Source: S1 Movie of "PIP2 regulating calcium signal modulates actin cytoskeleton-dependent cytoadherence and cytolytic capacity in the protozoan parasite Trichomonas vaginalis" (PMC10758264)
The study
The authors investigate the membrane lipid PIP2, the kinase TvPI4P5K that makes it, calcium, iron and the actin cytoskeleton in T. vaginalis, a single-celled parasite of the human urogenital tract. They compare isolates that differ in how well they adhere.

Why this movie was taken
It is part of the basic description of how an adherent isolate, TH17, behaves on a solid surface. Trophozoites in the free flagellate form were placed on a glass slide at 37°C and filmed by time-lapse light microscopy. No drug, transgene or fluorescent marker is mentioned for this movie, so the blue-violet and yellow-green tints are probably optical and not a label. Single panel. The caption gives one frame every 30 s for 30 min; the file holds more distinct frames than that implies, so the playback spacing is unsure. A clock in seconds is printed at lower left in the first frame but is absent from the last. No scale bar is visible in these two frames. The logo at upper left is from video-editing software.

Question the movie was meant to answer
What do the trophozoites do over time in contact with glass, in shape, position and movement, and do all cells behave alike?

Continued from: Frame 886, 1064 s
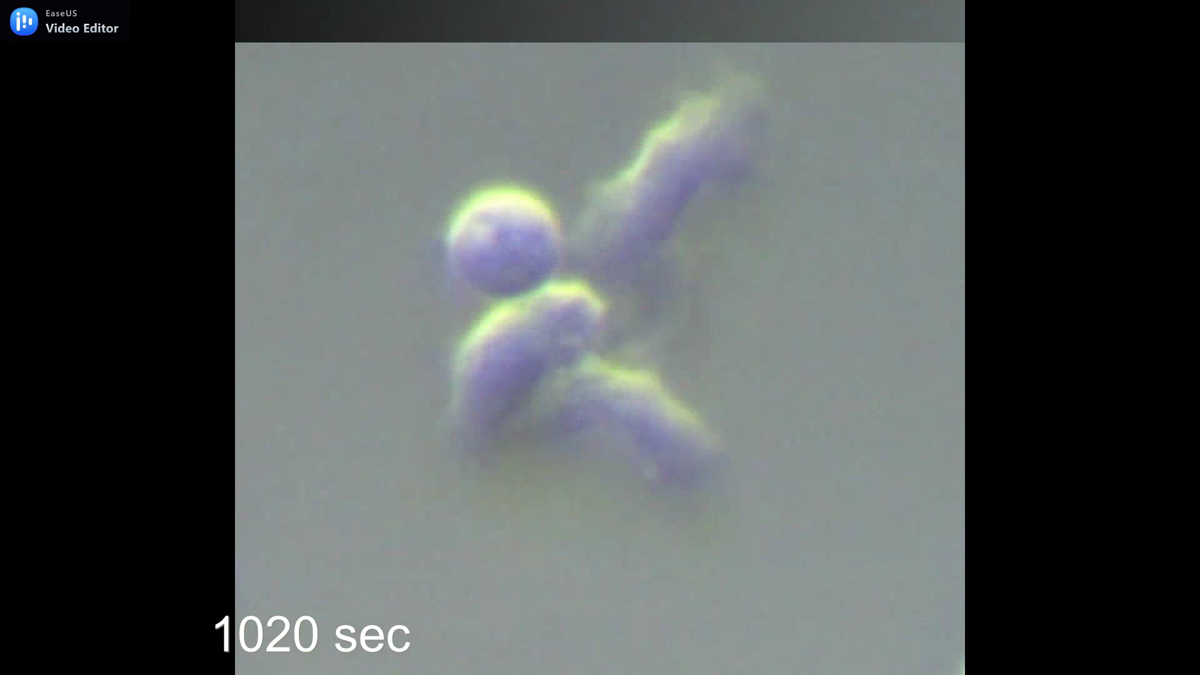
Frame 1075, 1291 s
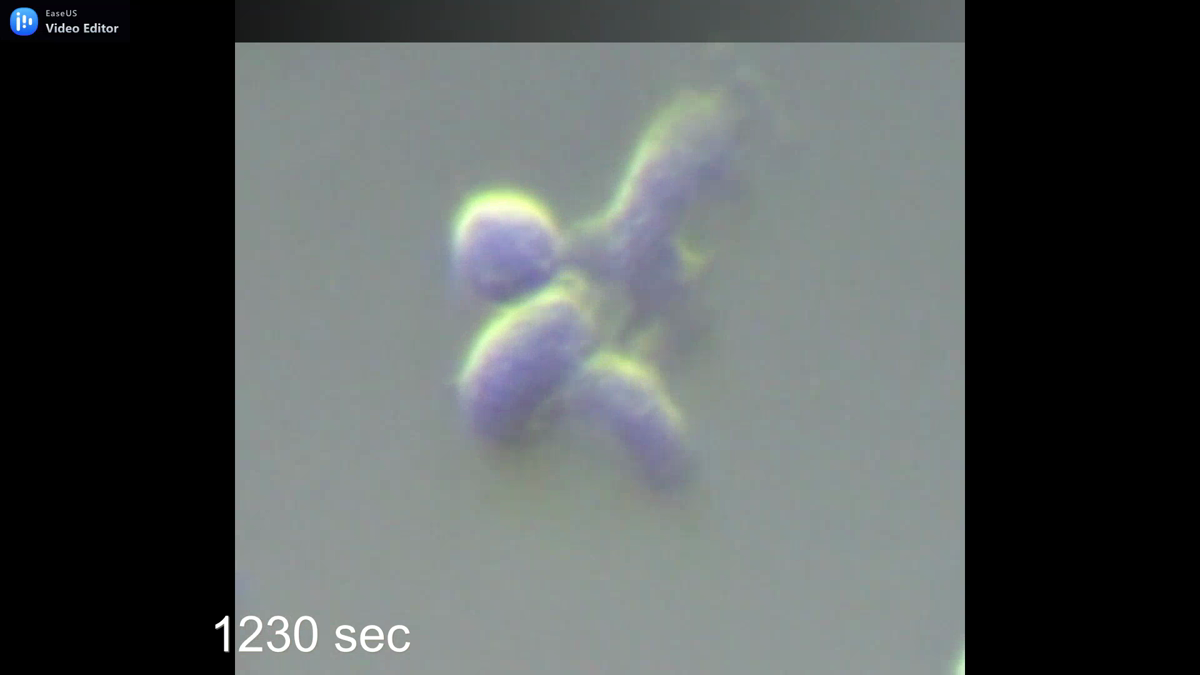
The upper-right trophozoite changes from a two-ended to a branched form, moving its bulk back toward its neighbours. Its faint base fills with granular cytoplasm between 1050 and 1080 s on the clock, which suggests that the base was thin, still-attached cell material. By 1110 s the cell has an arm toward the round upper-left cell and a lobe toward the lowest one, and a small side projection becomes distinct later. The outer end thins, partly refills, then retreats slightly by 1230 s, leaving wisps that may be retraction fibres or flagella. Several actin-driven protrusions probably now compete for the same cytoplasm, so the cell spreads without a stable front.

The second cell keeps its bean shape until about 1170 s, its junction end creeping slowly inward, then rounds into an ovoid by 1200 s. That end withdraws by about a quarter of a cell diameter in under a minute, leaving thin pale strands toward the upper-right cell. This suggests quick cortical contraction against lingering adhesions. At the same step the lowest cell, straight and slim since about 1080 s, shortens, and then arches, so pulling between the two is possible. The upper-left cell stays essentially round despite apparent contact with the new arm.

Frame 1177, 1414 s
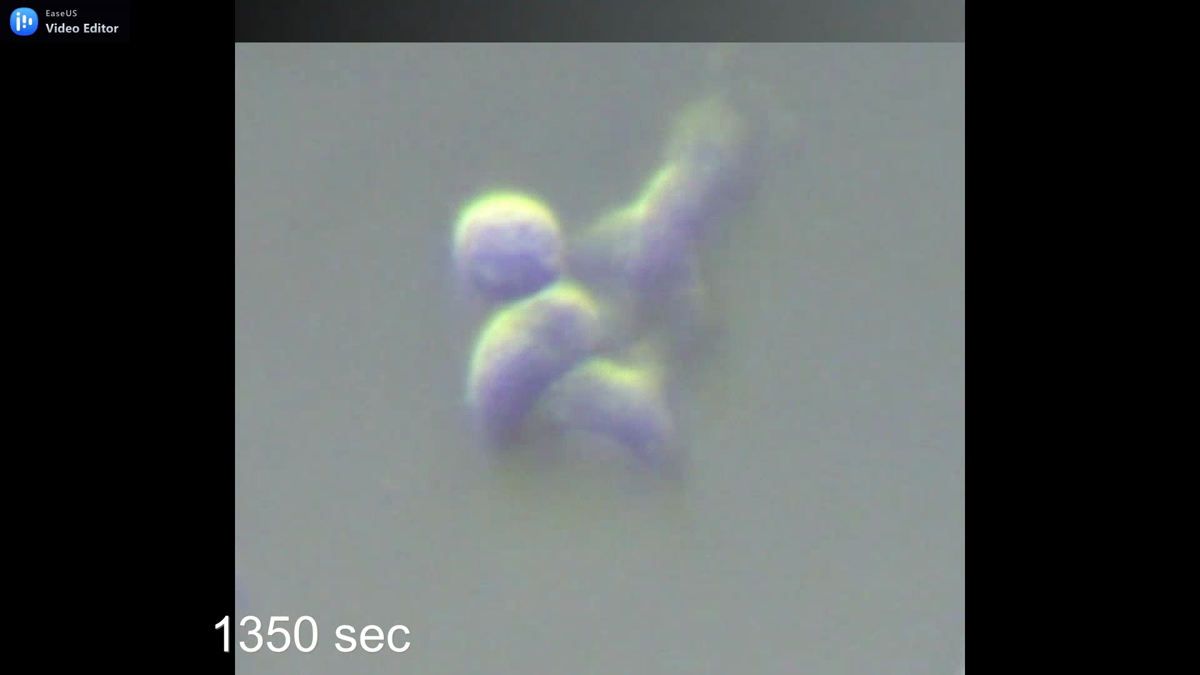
The upper-right trophozoite keeps its branched form but moves its thick cytoplasm away from the outer end. That end pales into a thin remnant by 1290 s on the clock yet stays in place, so it probably remains adherent while the contents are drawn inward. The small side projection shrinks away over the same period, and the arm toward the round cell broadens into a thin web by 1320 s. Losing one protrusion while another widens fits the competition suggested earlier, with cortical contraction and local actin assembly as likely drivers. Later fading of its inner lobe may be partly defocus.

The lowest cell alternates between straight and bent, then shortens into an angular body by 1350 s, still tucked against the second cell. Both shapes occur while the clock reads 1290 s, so this flexing cannot be timed reliably. The second cell briefly raises a pale, granule-poor peak into the junction around 1320 s, then withdraws it and curves into a slimmer crescent; its ovoid form was therefore another temporary contraction. The upper-left cell stays round, and no cell crawls away.

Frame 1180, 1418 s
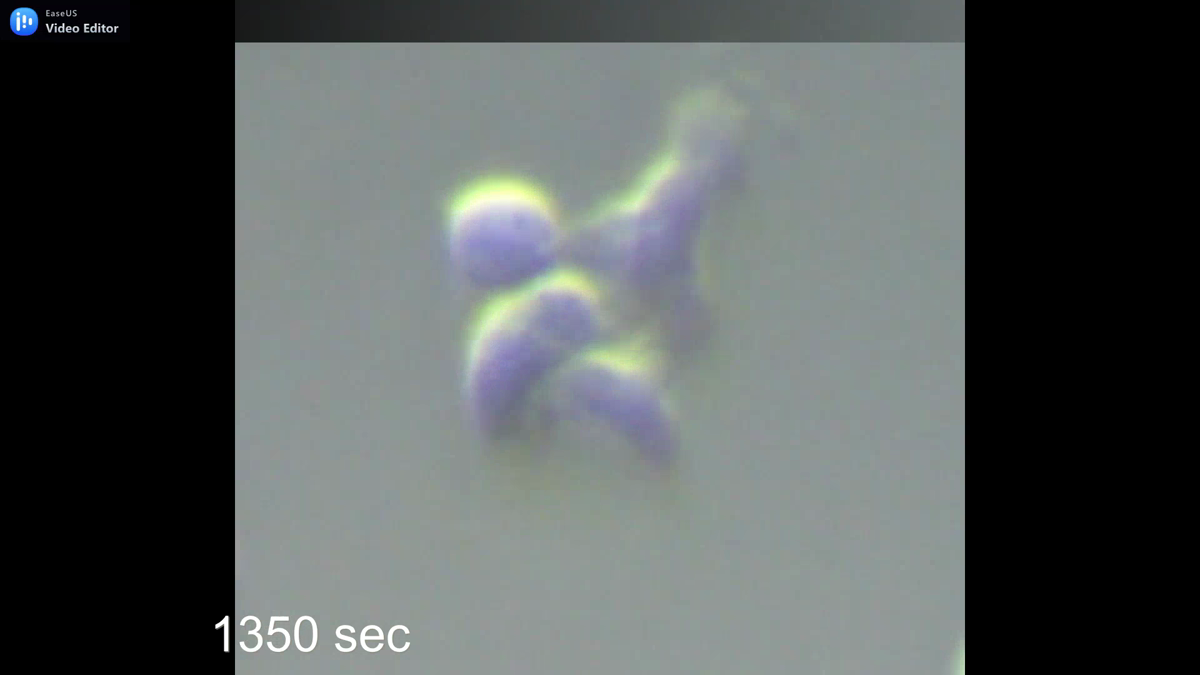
The upper-right trophozoite keeps its branched, multi-point attachment. Its inner lobe toward the lowest cell comes back into definition, so the fading in the last note was at least partly defocus and not withdrawal. A smooth concave margin now runs along the cell's outer flank from that lobe toward the pale outer end. This fits cortical tension, probably actomyosin, between held adhesions, although sharper focus also makes it easier to see. The arm to the round cell persists.

The lowest cell changes from angular to a slimmer, smoother crescent, its granular body bending away from a pale upper corner, possibly thin cortex left behind. The second cell's end at the junction looks like a rounded granular knob, marked off from the rest of its crescent. Local cytoplasm pooling or a bend out of plane could explain this; it need not be a new protrusion.

The upper-left cell stays round; its small upward shift is largely shared by the cluster, so it is mostly drift. The clock remains at 1350 s, so no rate can be given.

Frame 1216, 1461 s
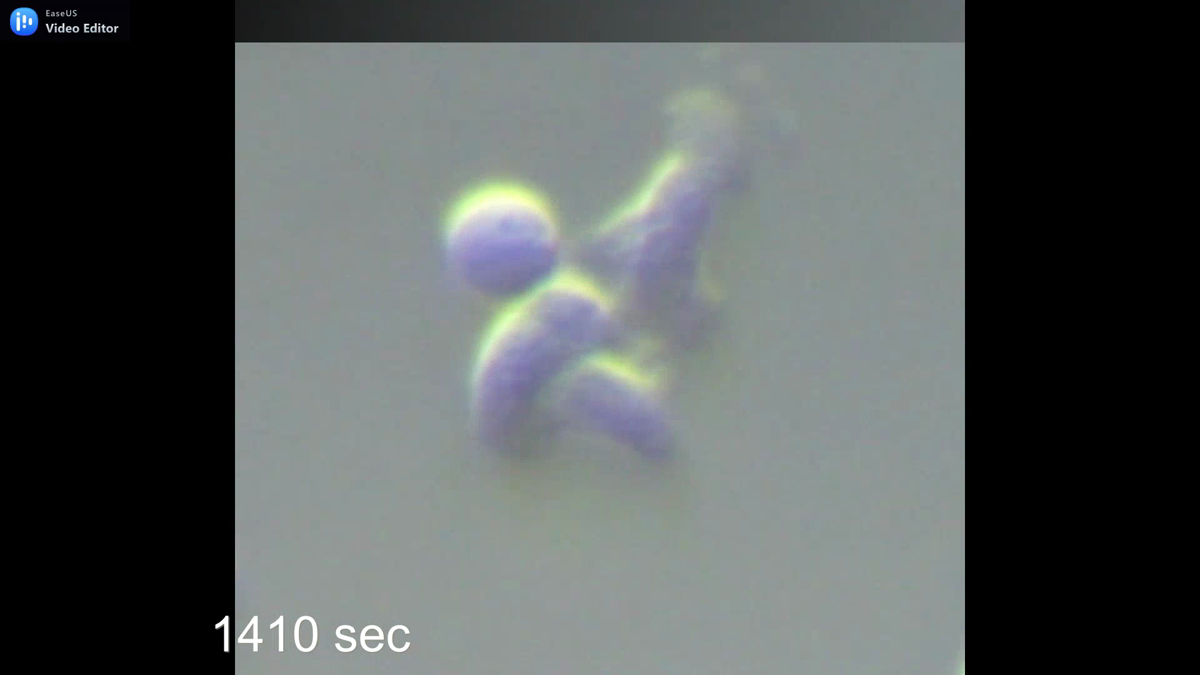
The second trophozoite pushes its junction end further toward the upper-right and lowest cells. The knob seen at 1350 s on the clock broadens while the clock reads 1380 s, then merges into a longer, angular granular end by 1410 s. Cytoplasm has probably flowed into a short actin-supported lobe, so the knob now looks more like the start of an extension than a simple bend out of plane, though some unbending could contribute.

The lowest cell first bends more sharply, then straightens into a thicker rod as its pale upper corner shrinks. This again looks like cortical flexing between held contacts.

The upper-right cell's arm thins and draws back from the round cell, leaving a pale gap that may still hold thin material. Its outer end pales further but stays in place, and a tiny projection appears on the concave flank, perhaps a new protrusion or a fibre coming into focus. The upper-left cell stays round as this contact weakens, and no cell crawls away.

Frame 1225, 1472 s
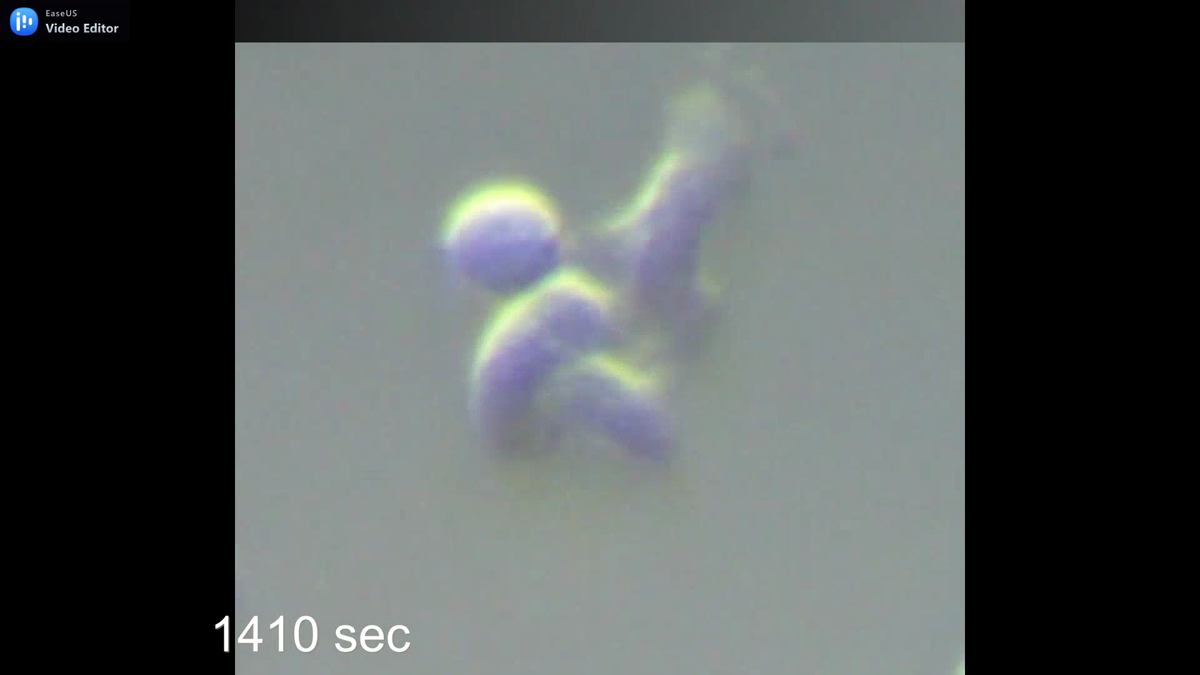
The upper-right trophozoite draws granular cytoplasm out of its arm toward the round cell and leaves a thinner sheet in place. The wedge at the arm's base pales early and stays pale when focus sharpens again, its edge becomes more concave, and faint material still spans most of the gap. This supports the last note's suspicion that the arm thinned without fully withdrawing; cortical tension, probably actomyosin, between held adhesions would explain the curved edge. The outer end stays in place, and the tiny flank projection fades and returns with focus, so it shows no growth.

The second cell keeps its overall outline, but its junction end again looks like a rounded granular knob behind a paler band. The merging described at 1410 s on the clock was therefore incomplete, or the cytoplasm has pooled there again; focus could also contribute. The lowest cell barely changes, and the upper-left cell stays round. The cluster's brief shift is shared drift, and the unchanged clock allows no rate.

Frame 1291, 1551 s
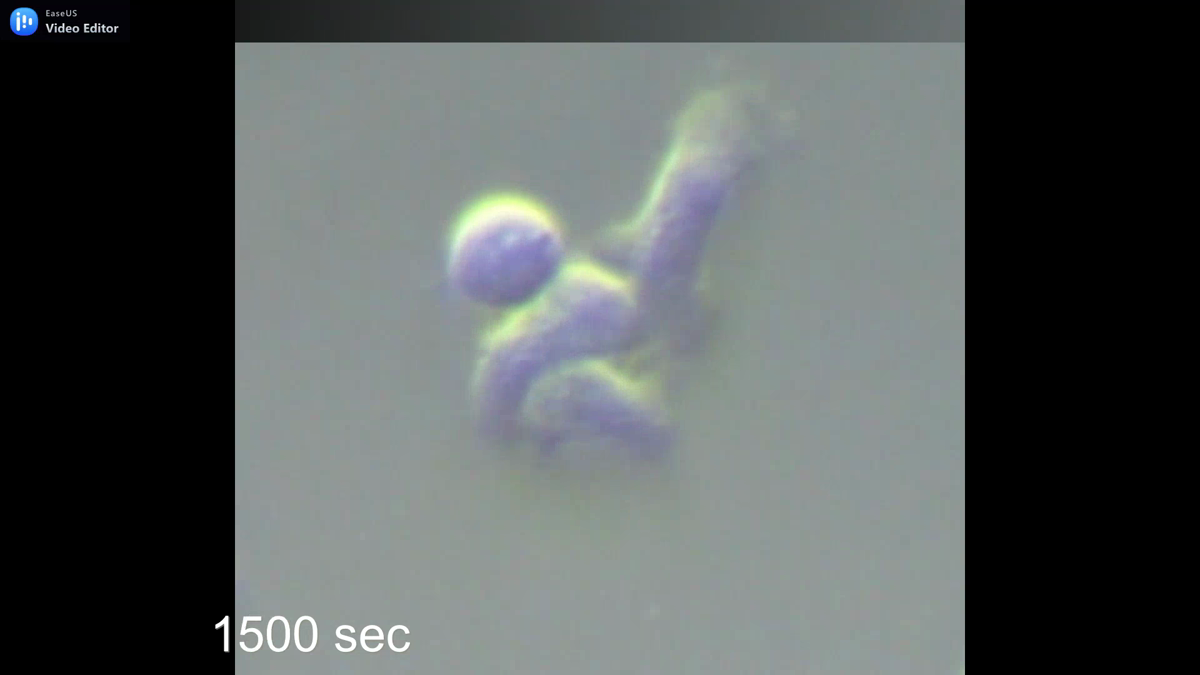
The second trophozoite is shifting its bulk into the junction lobe. Between 1410 and 1470 s on the clock its rounded knob loses its boundary and becomes continuous with the granular body. By 1500 s the lobe is broad and reaches the inner part of the upper-right cell, while the opposite limb has slimmed and the once smooth back is dented. Thickening at one end with thinning at the other supports cytoplasm flowing into a protrusion, probably driven by cortical contraction and local actin assembly. The limb's far end stays put, so this is extension, not crawling.

The lowest cell broadens from a slim rod into a mottled arch, mostly by the later 1440 s images. Its concave underside spans two end contacts, consistent with spreading under tension between held points.

The upper-right cell keeps its pale outer end and shortened arm, so that arm has not been rebuilt. The upper-left cell remains round; its sharper granules reflect focus, not a shape change.

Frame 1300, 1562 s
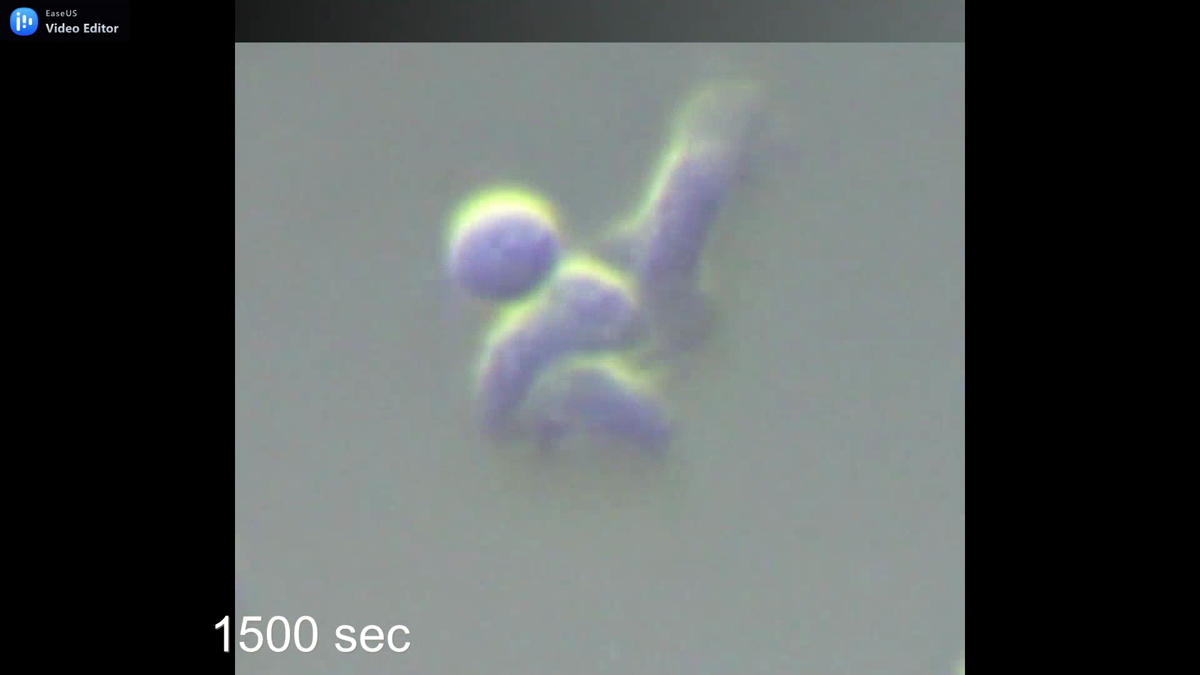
The second trophozoite keeps its bulk in the junction lobe, so the cytoplasm moved there at 1500 s on the clock has not flowed back. The lobe's end is rounder and its lower edge is distinct again after a spell of softer focus. The dent along the cell's back smooths into an even curve, consistent with cortex relaxing or tightening around the redistributed contents, though a small focus difference could hide a shallow dent.

The lowest cell stays arched between its two end contacts. Its granules now look concentrated in the main body, with a dark knob at the end beside the second cell and a paler stretch between. A similar knob at 1020 s was probably an arm with a thin connection, so this is more likely uneven filling than a fragment.

The upper-right cell keeps its pale outer end, shortened arm and inner lobe, and the upper-left cell stays round. The cluster's slight shift is mostly drift, and the unchanged clock allows no rate.

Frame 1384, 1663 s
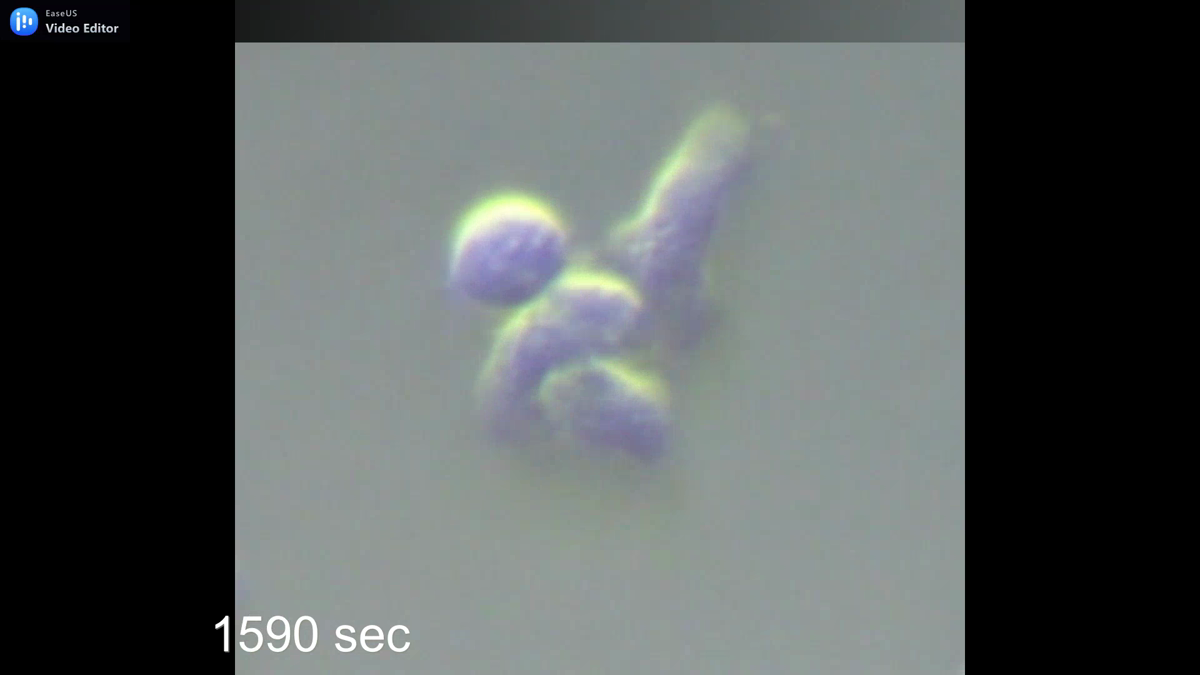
The upper-right trophozoite is starting to give up its outer attachment, after many minutes of holding that end in place while its contents moved. The broad, pale tip looks frayed at 1530 s on the clock, then narrows into a smaller rounded cap and retreats slightly by 1590 s, leaving a faint wisp beyond it that could be a retraction fibre or flagellum. Cortical contraction pulling on weakening adhesion would explain this. The arm toward the round cell shortens further and its base thickens, so the cell is becoming less branched.

The lowest cell stays arched through 1560 s, then abruptly gathers into a thick ovoid while the clock reads 1590 s. The knob beside the second cell disappears and the hollow underside fills, suggesting that the arm released and was drawn into the body; this supports its having been an arm rather than a fragment.

The second cell keeps its bulk at the junction, though its opposite limb pales, partly perhaps through defocus. The upper-left cell remains round.

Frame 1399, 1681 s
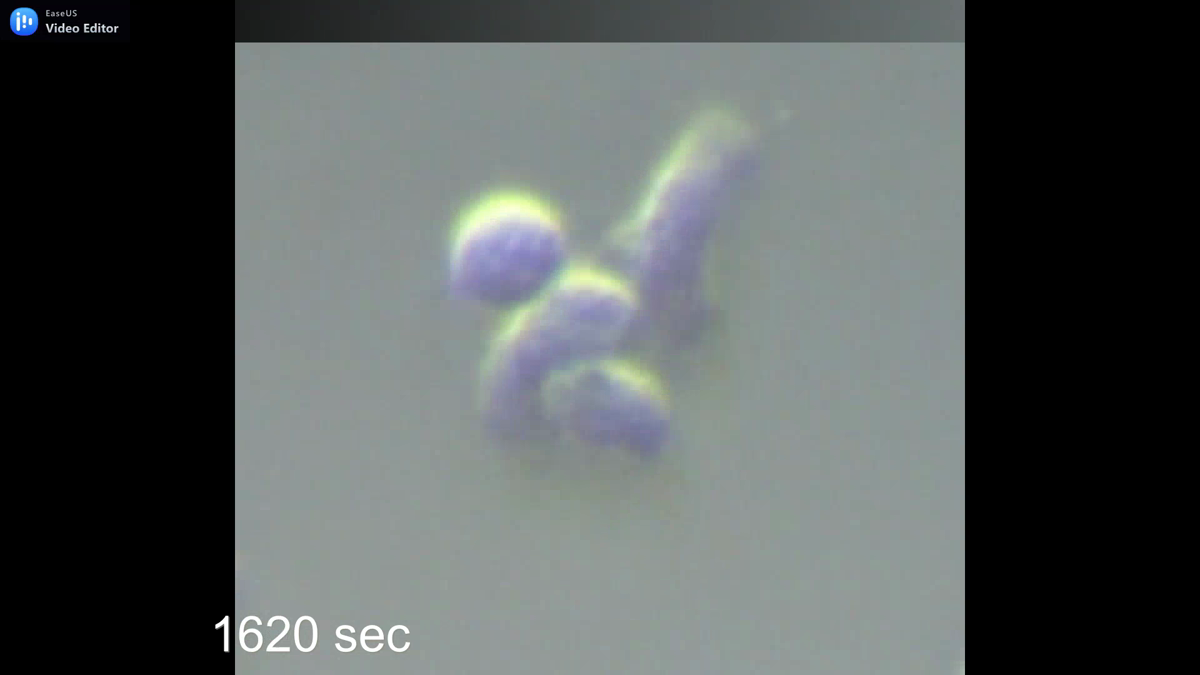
The upper-right trophozoite keeps its form as a slim, gently curved column with a shortened arm. The base of that arm, facing the round cell, looks paler and less granular, but the round cell loses detail in the same way after a strong refocus and the signal in the wedge is otherwise unchanged. There is no good evidence that cytoplasm has left the arm base.

The outer end neither retreats nor narrows further and leans slightly outward, so the release I suggested at 1590 s has not continued; the cell may have kept a smaller adhesion there.

The lowest cell stays gathered as a thick ovoid with a paler end against the second cell, so the arm it drew in has not been re-extended. The second cell's opposite limb is well defined again, so its earlier paling was mostly defocus. The upper-left cell stays round, still touching an active neighbour.

